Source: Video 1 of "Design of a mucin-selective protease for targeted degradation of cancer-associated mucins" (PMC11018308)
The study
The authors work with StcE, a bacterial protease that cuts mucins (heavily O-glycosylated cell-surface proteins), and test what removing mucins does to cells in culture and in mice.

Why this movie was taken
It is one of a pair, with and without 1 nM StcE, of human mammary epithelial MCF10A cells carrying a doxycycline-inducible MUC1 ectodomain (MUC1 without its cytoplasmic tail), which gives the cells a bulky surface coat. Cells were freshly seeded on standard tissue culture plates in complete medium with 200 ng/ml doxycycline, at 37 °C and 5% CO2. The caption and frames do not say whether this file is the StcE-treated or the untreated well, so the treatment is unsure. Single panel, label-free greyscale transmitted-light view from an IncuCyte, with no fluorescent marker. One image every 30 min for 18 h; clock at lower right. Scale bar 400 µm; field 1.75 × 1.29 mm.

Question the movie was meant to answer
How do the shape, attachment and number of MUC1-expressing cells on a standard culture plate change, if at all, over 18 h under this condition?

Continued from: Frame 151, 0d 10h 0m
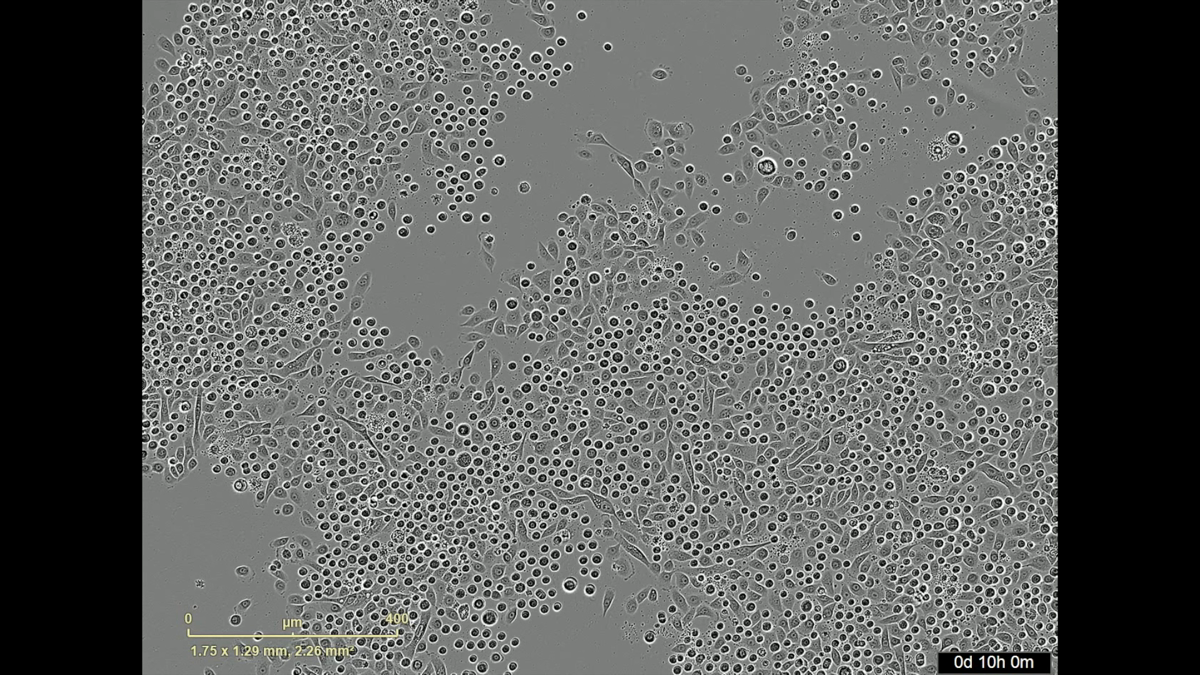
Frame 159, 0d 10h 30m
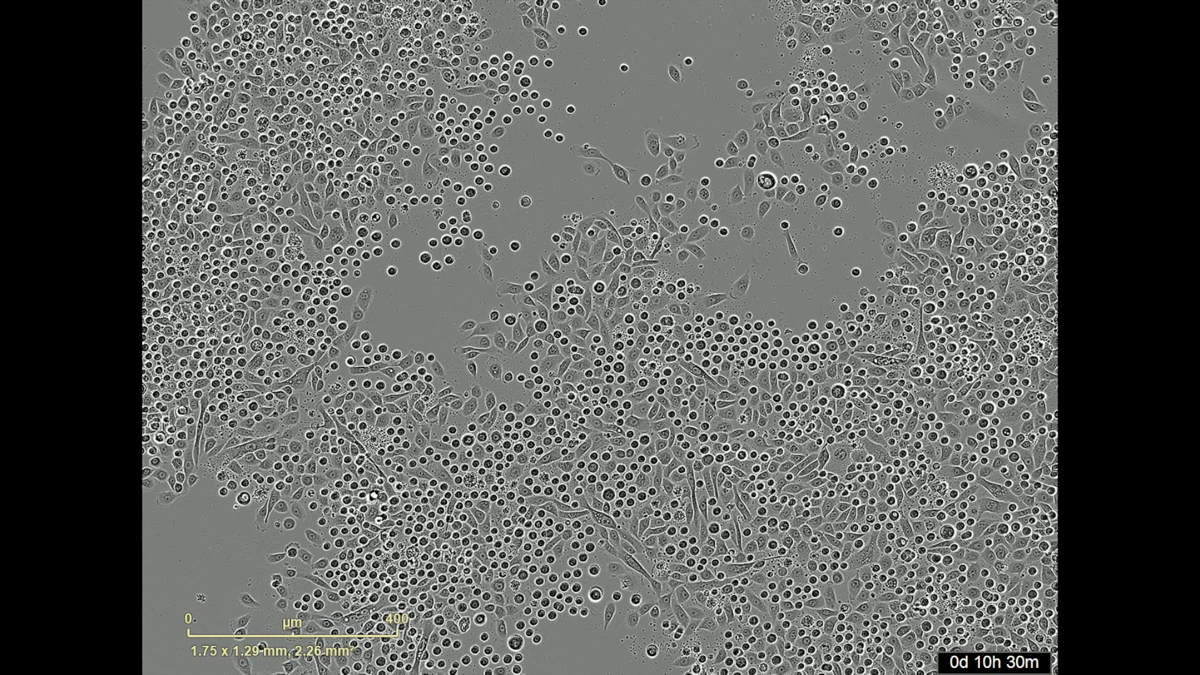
Anchored cells keep remodelling their grip, while loose spheres still slide past them. In the right clearing, the small granular round cell, a daughter of the earlier division, stretches into a narrow spindle almost in place once a common image shift of about 25 µm is discounted. Its granularity was therefore probably incomplete respreading and not death. The oval sister is no longer at its old spot; a greyer, partly rounded cell now touching the spindle's lower end is probably that sister, pulled or crawled about 70 µm back toward it, while the sphere at the upper end looks like a passing loose cell.

The spindle in the upper clearing shortens its long process but keeps the tip on a second spindle. That second cell lets go of the chain of cells at the edge of the central crowd and begins to move out toward it, probably as front protrusion and myosin contraction overcome its rear adhesions. At the right crowd's margin, another spindle instead lengthens to roughly 100 µm. Spheres at the left crowd's edge disperse into the clearing, still weakly bound. The fragments in the upper right loosen into a wider debris cloud, as expected of a cell that has died. The number of round cells stays level, so few loose cells are being secured now.

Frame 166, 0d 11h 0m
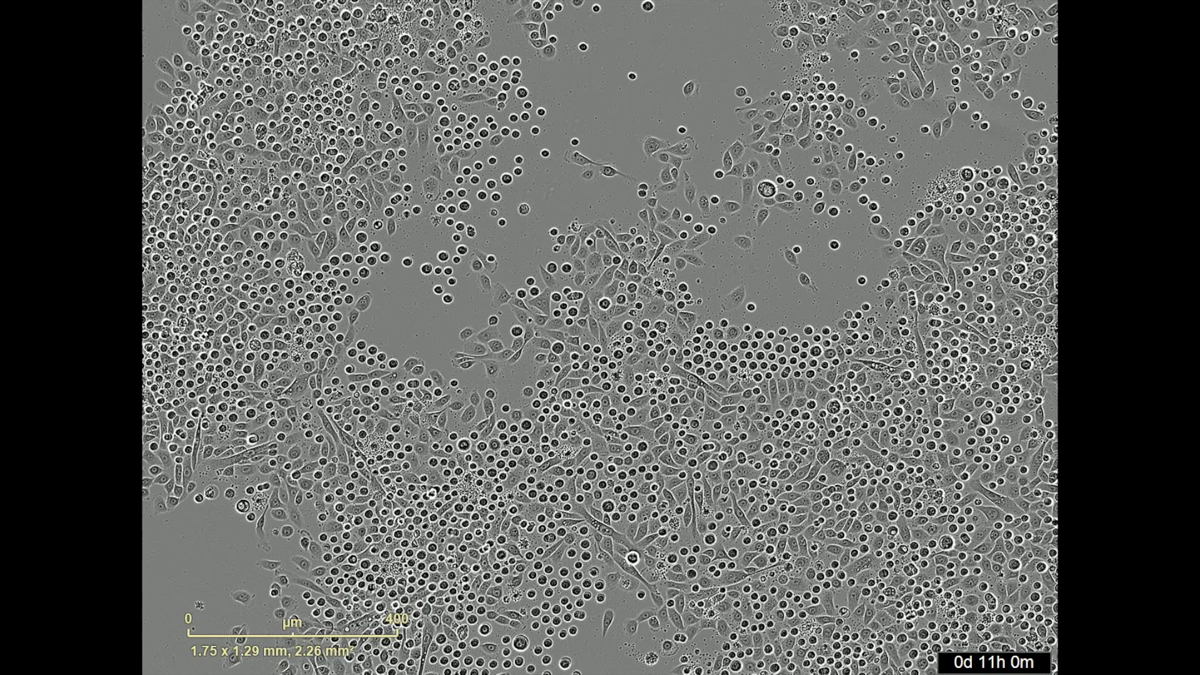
The population remains divided between loosely held spheres and anchored cells that keep reshaping. Between the left crowd and its clearing, round cells disperse, while those along the lower edge of the right clearing pack into a tighter, almost hexagonal raft. The raft keeps its regular spacing without flattening, which suggests carried, weakly bound cells; coat repulsion or simple sphere contact would both allow this. Below it, a row of flat cells is now more exposed, touching but not clearly sealed.

In the right clearing, the narrow spindle shortens to an oval, and the rounded cell at its lower end flattens into a second small spindle with a thin tail. They are the only flat pair in that part of the clearing, so they are very probably the two daughters respreading. In the upper clearing, the second spindle has left the central crowd and joins the first, trailing a long process back the way it came, another late rear release. A large bright-haloed sphere now sits on the long spindle cells near the lower clearing; mitotic rounding is possible, though a similar sphere nearby has gone and may have drifted there.

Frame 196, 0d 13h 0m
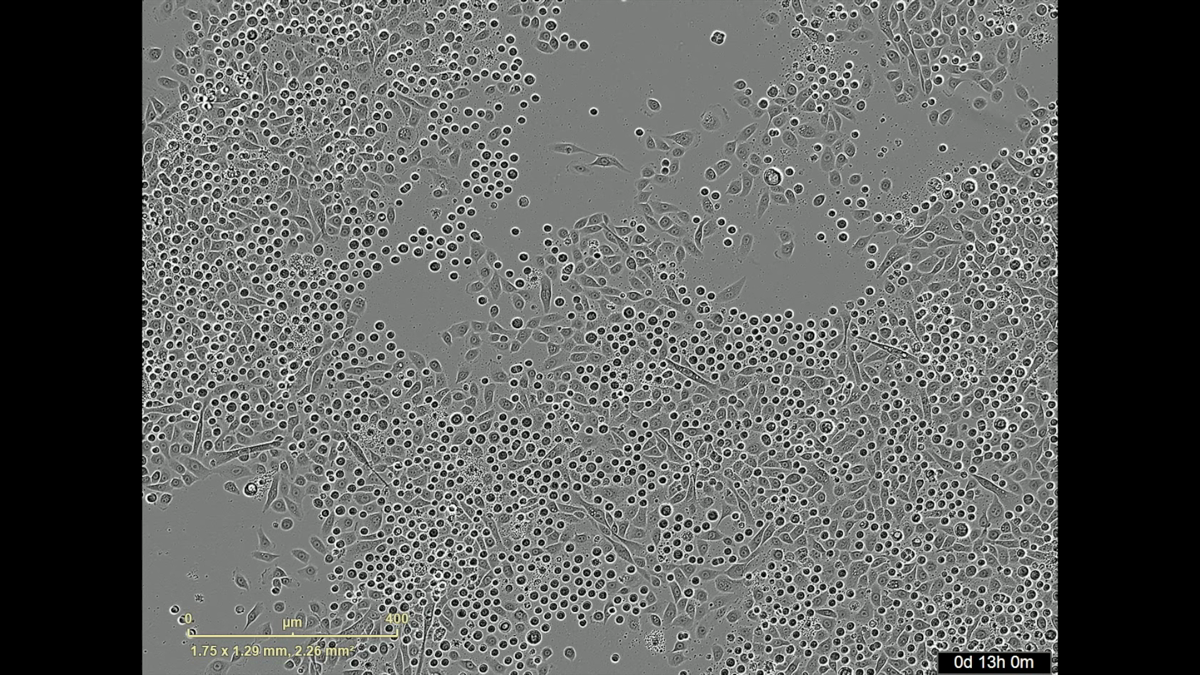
Cells already anchored are beginning to group, while the pool of round cells has stopped shrinking: their number is about the same at 11 and 13 hours, a little under half of the start. Along the top of the central crowd, flat cells become more closely packed, and those beside the left clearing become more oval or angular. E-cadherin contacts may be starting there, but no sealed sheet is visible. In the lower-left clearing, more separate flat cells occupy open plastic, probably by crawling from the crowd or spreading after arrival. Either the cells able to grip have mostly done so, or new attachment is balanced by spheres drifting in or letting go.

In the right clearing, the two daughters change between spindle and oval shapes, then come to lie against one another, so their grip supports movement. The raft below stays round, and spheres gather into a second raft at the left crowd's edge: two more hours on the plate have not secured these cells. The companion well holds almost no loose spheres at this time, so the persistence here is not simply a matter of time since seeding.

The large sphere on the long spindles remains until 12.5 hours but is gone at 13, without identifiable daughters, leaving mitosis unproven.

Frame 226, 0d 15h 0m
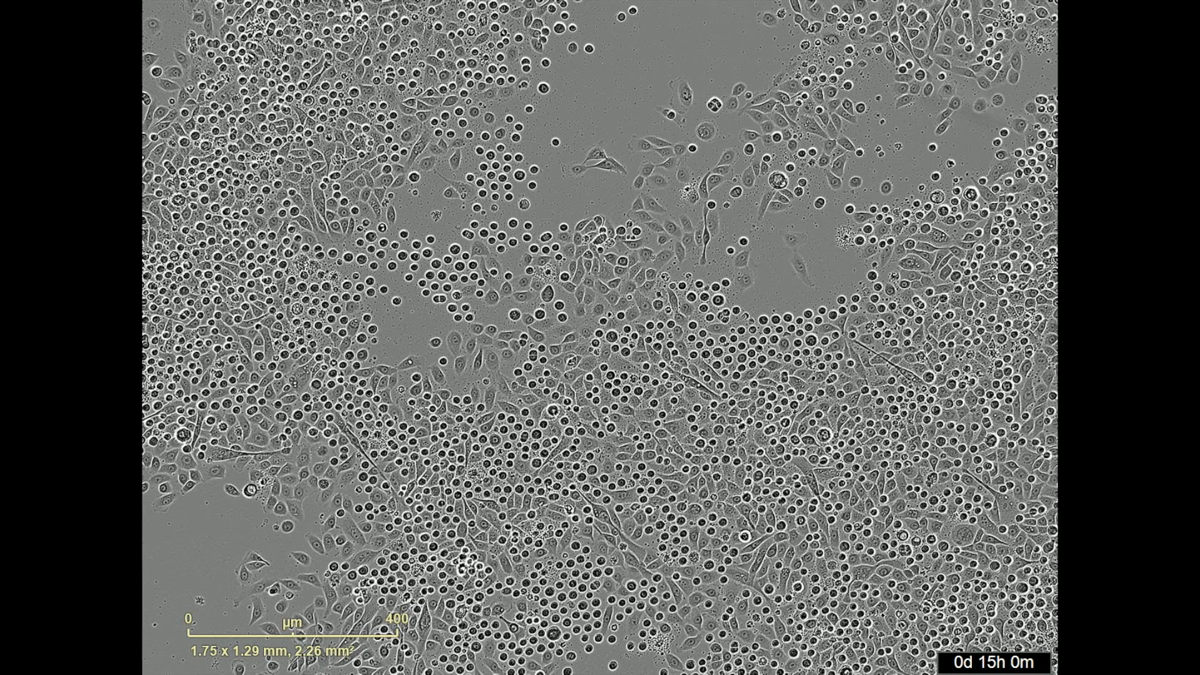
The population is dividing more sharply into crawling, anchored cells and spheres that still fail to grip. At the lower-left margin, round cells move aside and flat cells become exposed as a loosely touching fringe. Others gather into small groups on the open plastic beyond, where E-cadherin contacts may be forming, though gaps remain. In the right clearing, the two daughters stay in contact to about 14.5 hours, then their nuclei move to about 50 µm apart as one elongates, its thin end still pointing at its sister. At the central crowd's edge a spindle stretches to roughly 100 µm, consistent with actin-driven extension.

At the far side of the right clearing a cell dies: it is round and knobbly at 13.5 hours, then breaks up in place into a granular cloud that widens until 15 hours. Not all unanchored cells are therefore surviving.

Spheres meanwhile drift into the upper part of the left clearing and form a raft there. They remain round despite open plastic nearby, so crowding alone cannot explain their failure to spread. A compact, four-lobed cluster also seems to be carried past anchored cells without coming apart, so some loose cells may adhere to each other or divide without separating. Persistent rounding at 15 hours, against an almost fully spread companion well, fits an intact mucin coat, though poor viability must explain some of it.

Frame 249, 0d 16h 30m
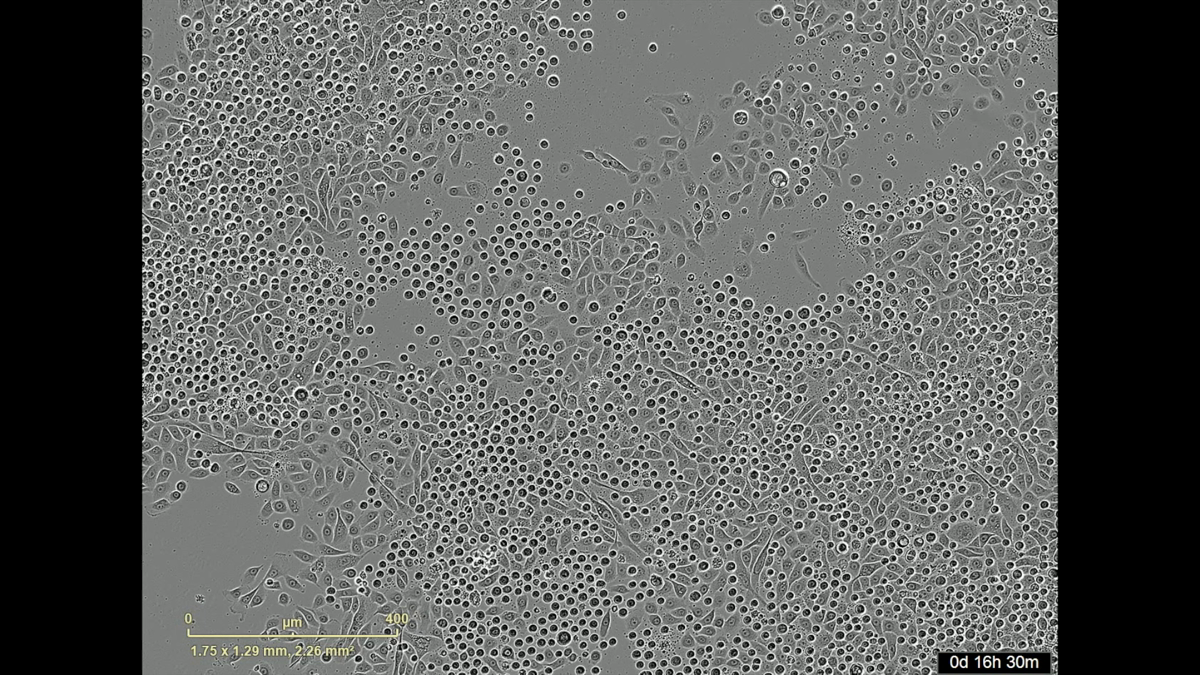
The loose spheres are now visibly travelling over a carpet of flat cells, and not only across bare plastic. Between the left and central crowds, and in the lower part of the central crowd, spheres regroup into new rafts while the long spindles and flat neighbours beneath them largely hold position. Many spheres may therefore have lost access to the matrix-coated plastic, and their persistent rounding could partly reflect being stranded on top of other cells. Stranding is not the whole cause: spheres over open plastic in the left clearing also stay round, and the companion well, whose crowds began similarly packed, has almost none left. An anti-adhesive coat could also keep spheres from binding the cells below.

Anchored cells keep remodelling. In the right clearing, one daughter stretches to about 100 µm by 16 hours with a long, thin tail and is only slightly shorter at 16.5, so its rear still grips. The upper-clearing pair aligns into a spindle-like strip about 100 µm long. Flat cells at the top of the central crowd meet along more straight edges, perhaps through E-cadherin, but no sealed sheet forms.

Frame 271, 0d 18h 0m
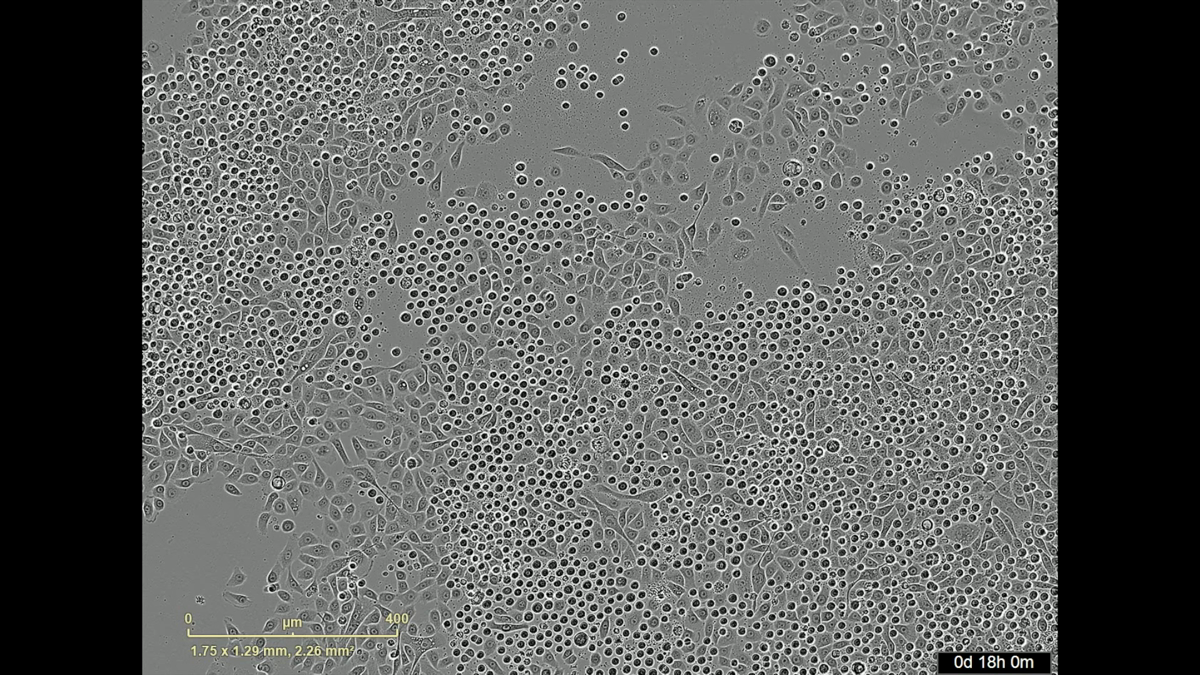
After 18 hours the population is still split: anchored cells crawl and group, while loose spheres number about half of the starting count, slightly more than at 9.5–12.5 hours. Drift into the field, detachment or division of floating cells could each add them. Where the left and lower crowds meet, spheres move off and expose a broad fringe of flat, loosely touching cells. In the left clearing the raft shifts and the bare plastic shrinks, yet its spheres stay round.

Anchored cells keep rearranging. In the right clearing, the long-tailed daughter lets its tail go and is a compact oval at 17 hours, then stretches out again until it lies against its sister at 18. In the upper clearing, one of the paired spindles extends outward, leaving the two nearly end to end, probably through front-led actin protrusion. The central long spindles splay apart above flat, polygonal cells. The large bright sphere in the upper-right group turns granular by 18 hours, perhaps dying.

Attachment is therefore possible but slow and incomplete. In the companion well, by contrast, nearly every cell has flattened and most lie in a continuous polygonal sheet. An intact MUC1 coat is the best single explanation here, with adhesion perhaps won by thinly coated cells, so this is probably the well without StcE; no label confirms it.

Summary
MCF10A cells sediment, bind matrix on the plastic through integrins, then spread and crawl using actin. A tall MUC1 coat can hold the membrane away from matrix and slow the first step. For about 1.5–2 hours nearly all the cells were spheres, carried in groups across the plate, probably by medium flow; only a rare few held by 1.5 hours. From 2 hours scattered cells flattened and held position while neighbours drifted past, and one probably went from sphere to flat disc within half an hour. By 6–8.5 hours attachment had spread through every crowd, and anchored cells polarised, trailed tails and moved. The number of round cells fell to a little under half of its start by 9.5 hours and then stopped falling. One rounded migrant very probably divided at 8.5–9 hours, its two daughters followed to 18 hours with one less certain step; a second rounded cell may have divided. By 13–18 hours flat cells formed fringes and touching groups, perhaps beginning E-cadherin contacts, but no sealed sheet. Many cells stayed round, gathering into rafts over both bare plastic and flat cells. At least two cells disintegrated in place. The outcome was a split population: one part anchored and migrating, the other barely held.

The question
The movie answers most of the question. Shape and attachment changed clearly but incompletely: detected spheres went from about 2,600 in the field at 0 hours to about 1,150 at 9.5–12.5 hours and 1,300 at 18 hours. The companion movie gives the comparison. Its spheres, about 2,000 at the start, were mostly flattening by 1.5 hours, under a tenth remained round at 3.5 hours, and by 18 hours nearly all were flat and most lay in a continuous sheet. Since StcE should remove the coat that blocks adhesion, this movie is probably the untreated well and the companion the StcE-treated one. That is an inference: neither is labelled, and each is one field of one well. Total cell number is unresolved, because spheres drifted in and out and lay over flat cells.

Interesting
1. Neighbouring cells differ sharply in grip: some spread by 4.5 hours, while others stay round at 18 hours even over open plastic. I am sure of the split and of its near absence in the companion well, less sure of the cause. Uneven MUC1 coats could explain it, as could viability. Staining live cells for MUC1 and death, tracking their spreading and adding StcE late would test this.

2. Many loose spheres keep smooth, intact outlines at 18 hours, and some appear as touching pairs; their number creeps up after 12.5 hours. They may survive without anchorage, since in other work the MUC1 ectodomain protects epithelial cells from death after detachment (PMC4649521). The pairs could be divisions or cells sticking together. I hold this weakly. A viability dye, a nuclear marker and faster imaging would tell, with and without doxycycline.

3. Spheres regroup over flat cells without joining them (16.5–18 hours), packing in regular rafts. Coat repulsion or missing E-cadherin contacts could cause this; I am moderately sure of the behaviour. Confocal imaging of E-cadherin and gap width, with and without StcE or sialidase, would separate these.

